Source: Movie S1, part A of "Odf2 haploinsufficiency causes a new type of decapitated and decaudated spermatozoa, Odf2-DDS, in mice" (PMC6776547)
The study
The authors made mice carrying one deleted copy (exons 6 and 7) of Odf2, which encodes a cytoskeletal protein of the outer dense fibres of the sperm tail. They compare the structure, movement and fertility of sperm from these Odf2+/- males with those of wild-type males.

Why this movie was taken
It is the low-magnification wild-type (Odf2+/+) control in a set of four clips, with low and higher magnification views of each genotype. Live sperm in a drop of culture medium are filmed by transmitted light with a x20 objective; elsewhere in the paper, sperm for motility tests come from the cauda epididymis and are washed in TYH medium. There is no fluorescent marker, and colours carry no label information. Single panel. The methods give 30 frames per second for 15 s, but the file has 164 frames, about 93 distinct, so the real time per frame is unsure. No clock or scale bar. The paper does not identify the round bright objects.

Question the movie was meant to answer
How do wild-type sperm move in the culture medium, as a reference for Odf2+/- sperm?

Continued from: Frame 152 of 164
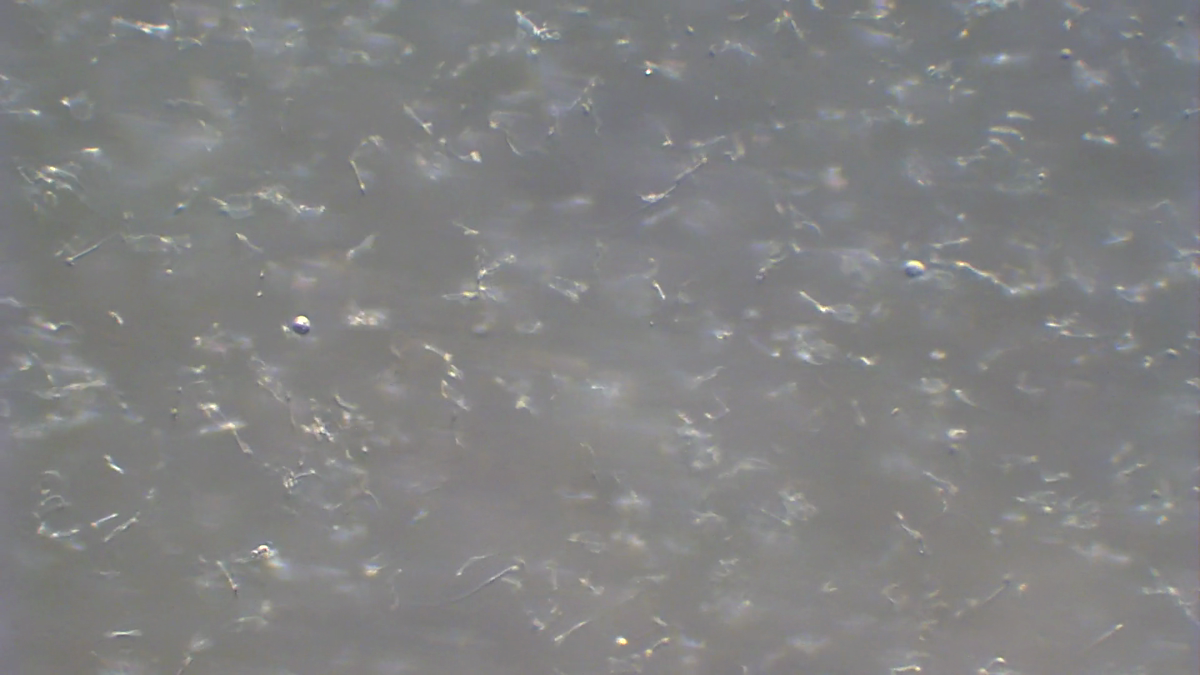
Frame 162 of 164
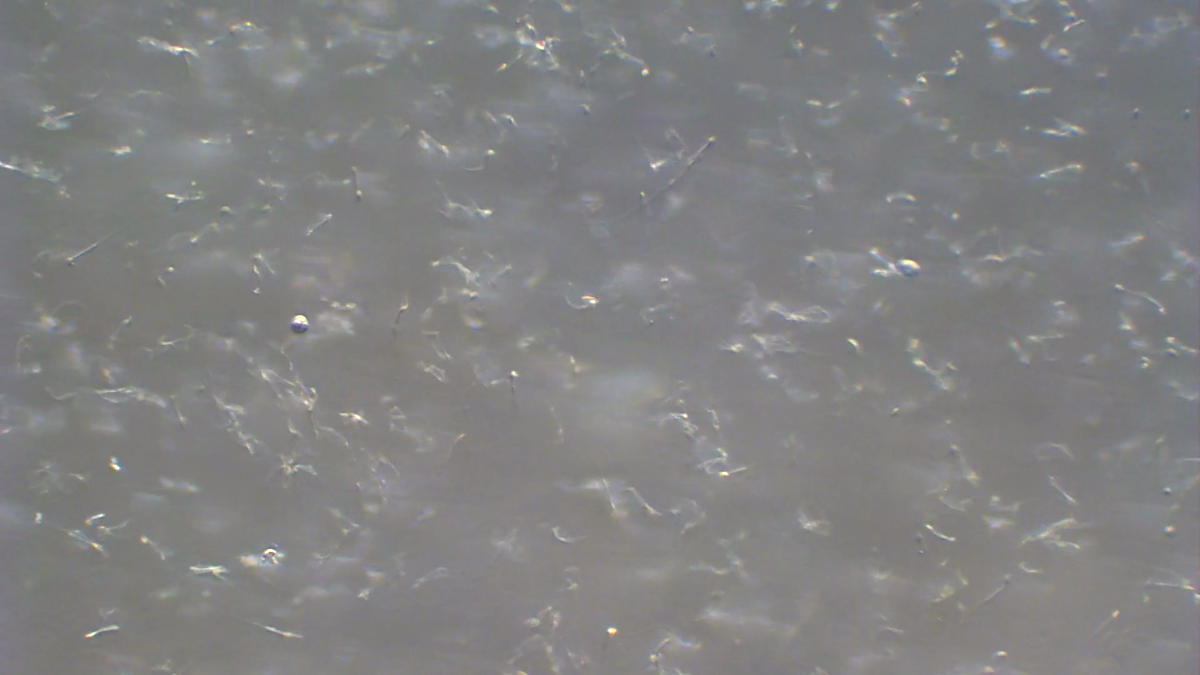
The wild-type sperm keep beating and swimming in mixed directions with no sign of slowing as the clip nears its end. The thread arching from the straight arm above and to the right of the left-hand sphere leaves within a few frames, so it was probably a crossing sperm; the arm itself turns a little more upright without bending. The oblique long sperm near the middle curves its front upward and then straightens, while its head advances along its own axis and the loop near its tail opens and disappears. It is best read as a live but weak swimmer with another cell crossing behind it.

Left of the right-hand sphere, one group changes from a slanted profile to a V and then a loop without leaving, consistent with tethered or crowded tails beating. At the sphere, the long wavy profile is replaced by a slender one on its upper left that remains to the end; attachment is possible but unproven.

The lower-left rod hardly moves but is strongly shortened, as a straight, immotile cell tilting toward the line of sight would be, while both spheres creep slightly left. Overall, the control shows sustained motility, but it cannot supply reliable swimming speeds or beat frequencies.

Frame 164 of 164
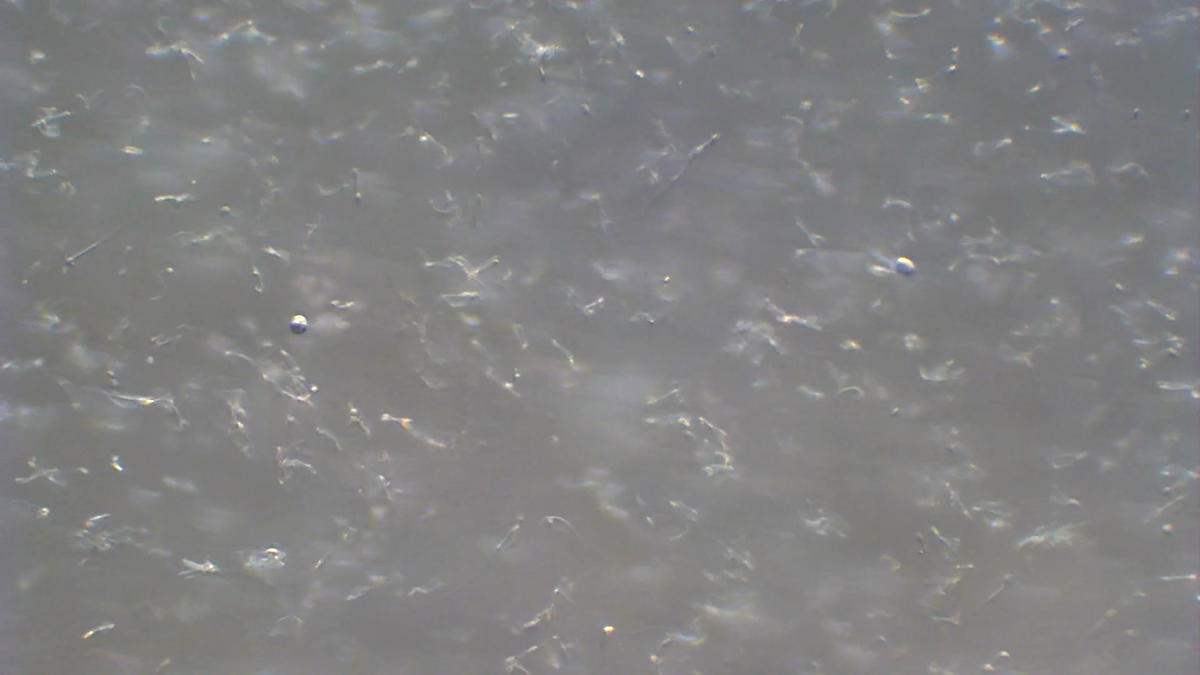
The wild-type sperm are still beating and swimming in mixed directions when the clip ends. Only one distinct change is recorded here, because frame 163 repeats 162, yet in that single step most sharply focused cells bend, move or leave the focal plane. Just right of the left-hand sphere, a dark-edged, slanted profile disappears, while the straight arm above keeps its place and near-vertical angle. The oblique long sperm near the middle changes little, as expected of a slow swimmer, and the tangle below the left-hand sphere loosens without leaving. These contrasts again fit free swimmers passing a few slow, held or immotile cells, with some motile members crowded or partly held.

The slender profile at the right-hand sphere gives way to a paler patch on its left, making lasting attachment less likely. Both spheres creep slightly the same way, consistent with weak flow.

As a reference for Odf2+/- sperm, this clip therefore shows sustained, vigorous motility in most in-focus wild-type cells, with a minority slow, held or immotile. It cannot show how ODF2 contributes to the beat.

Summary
Wild-type mouse sperm swim by bending the flagellum. From other work, dynein slides the axonemal doublets, ATP powers the cycle, and outer dense fibres containing ODF2 are thought to maintain tail elasticity and protect it from shear (PMC5824370). The movie shows the resulting movement, not these molecules. From frame 1 to 164 (real duration unsure), most sharply focused sperm turn, bend or change place from one distinct frame to the next, in mixed directions and without measurable slowing.

A minority behave differently. The lower-left rod turns and drifts without bending throughout, by about four sphere diameters, so it is carried passively. The straight rod above and to the left of the left-hand sphere keeps one end in place while the rest swings through an end-on view to the other side (about 40–92), the best case of a pinned cell. The bent sperm below that sphere keeps nearly the same outline for long spells (57–98) and drifts by more than two sphere diameters (3–98), so it is probably a stiff or feeble cell, not a tail beating against an anchor. One long sperm near the middle flexes slowly and repeatedly while advancing head first. A central knot of active sperm moves leftward as a group (56–119), then scatters (about 135), whereas the bright-centred lower-left cluster stays. The spheres creep by different amounts and directions overall, indicating weak local flow.

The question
Wild-type sperm move vigorously and continuously in many directions, driven by beating tails, while a few are slow, immotile, held or crowded together. The movie answers the question partly. Sustained motility is clear from the rapid turnover between neighbouring frames, already evident by frame 7 and still present in the last step, 162–164. In the companion low-magnification Odf2+/- clip nearly every profile keeps its place and shape between frames, so the contrast at this scale is large. Speed, beat frequency, waveform and the motile fraction cannot be read reliably, because sperm overlap in depth, leave focus and move too far between distinct frames, and neither scale nor timing is certain. This control cannot show how ODF2 shapes the beat.

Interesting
1. The long sperm kinks behind its head and lifts again about every 24 file frames. If the clip lasts the stated 15 s, that is roughly two seconds per cycle, slower than the 2–3 Hz resting beat reported for mouse sperm (PMC2991337), but sparse frames could make a faster beat look slow. I am confident that it is one live cell, unsure of its true rate. High-speed imaging would settle this.

2. One cluster stays put while another travels as a loose group. Sperm may adhere by heads or tails, be caught on debris, or simply crowd together. I am fairly sure of both behaviours, but not of the cause. Head and tail labels with fast three-dimensional imaging, at several dilutions, could separate these.

3. The bent sperm may have an angulated tail. In earlier work, bent tails were under 5% of normal mouse sperm but over half in Odf2 gene-trap chimaeras of high percentage (PMC2894780). My confidence that it is one bent, mostly passive cell is moderate. High-magnification imaging followed by electron microscopy of such cells in both genotypes would test whether bending reflects missing fibres.

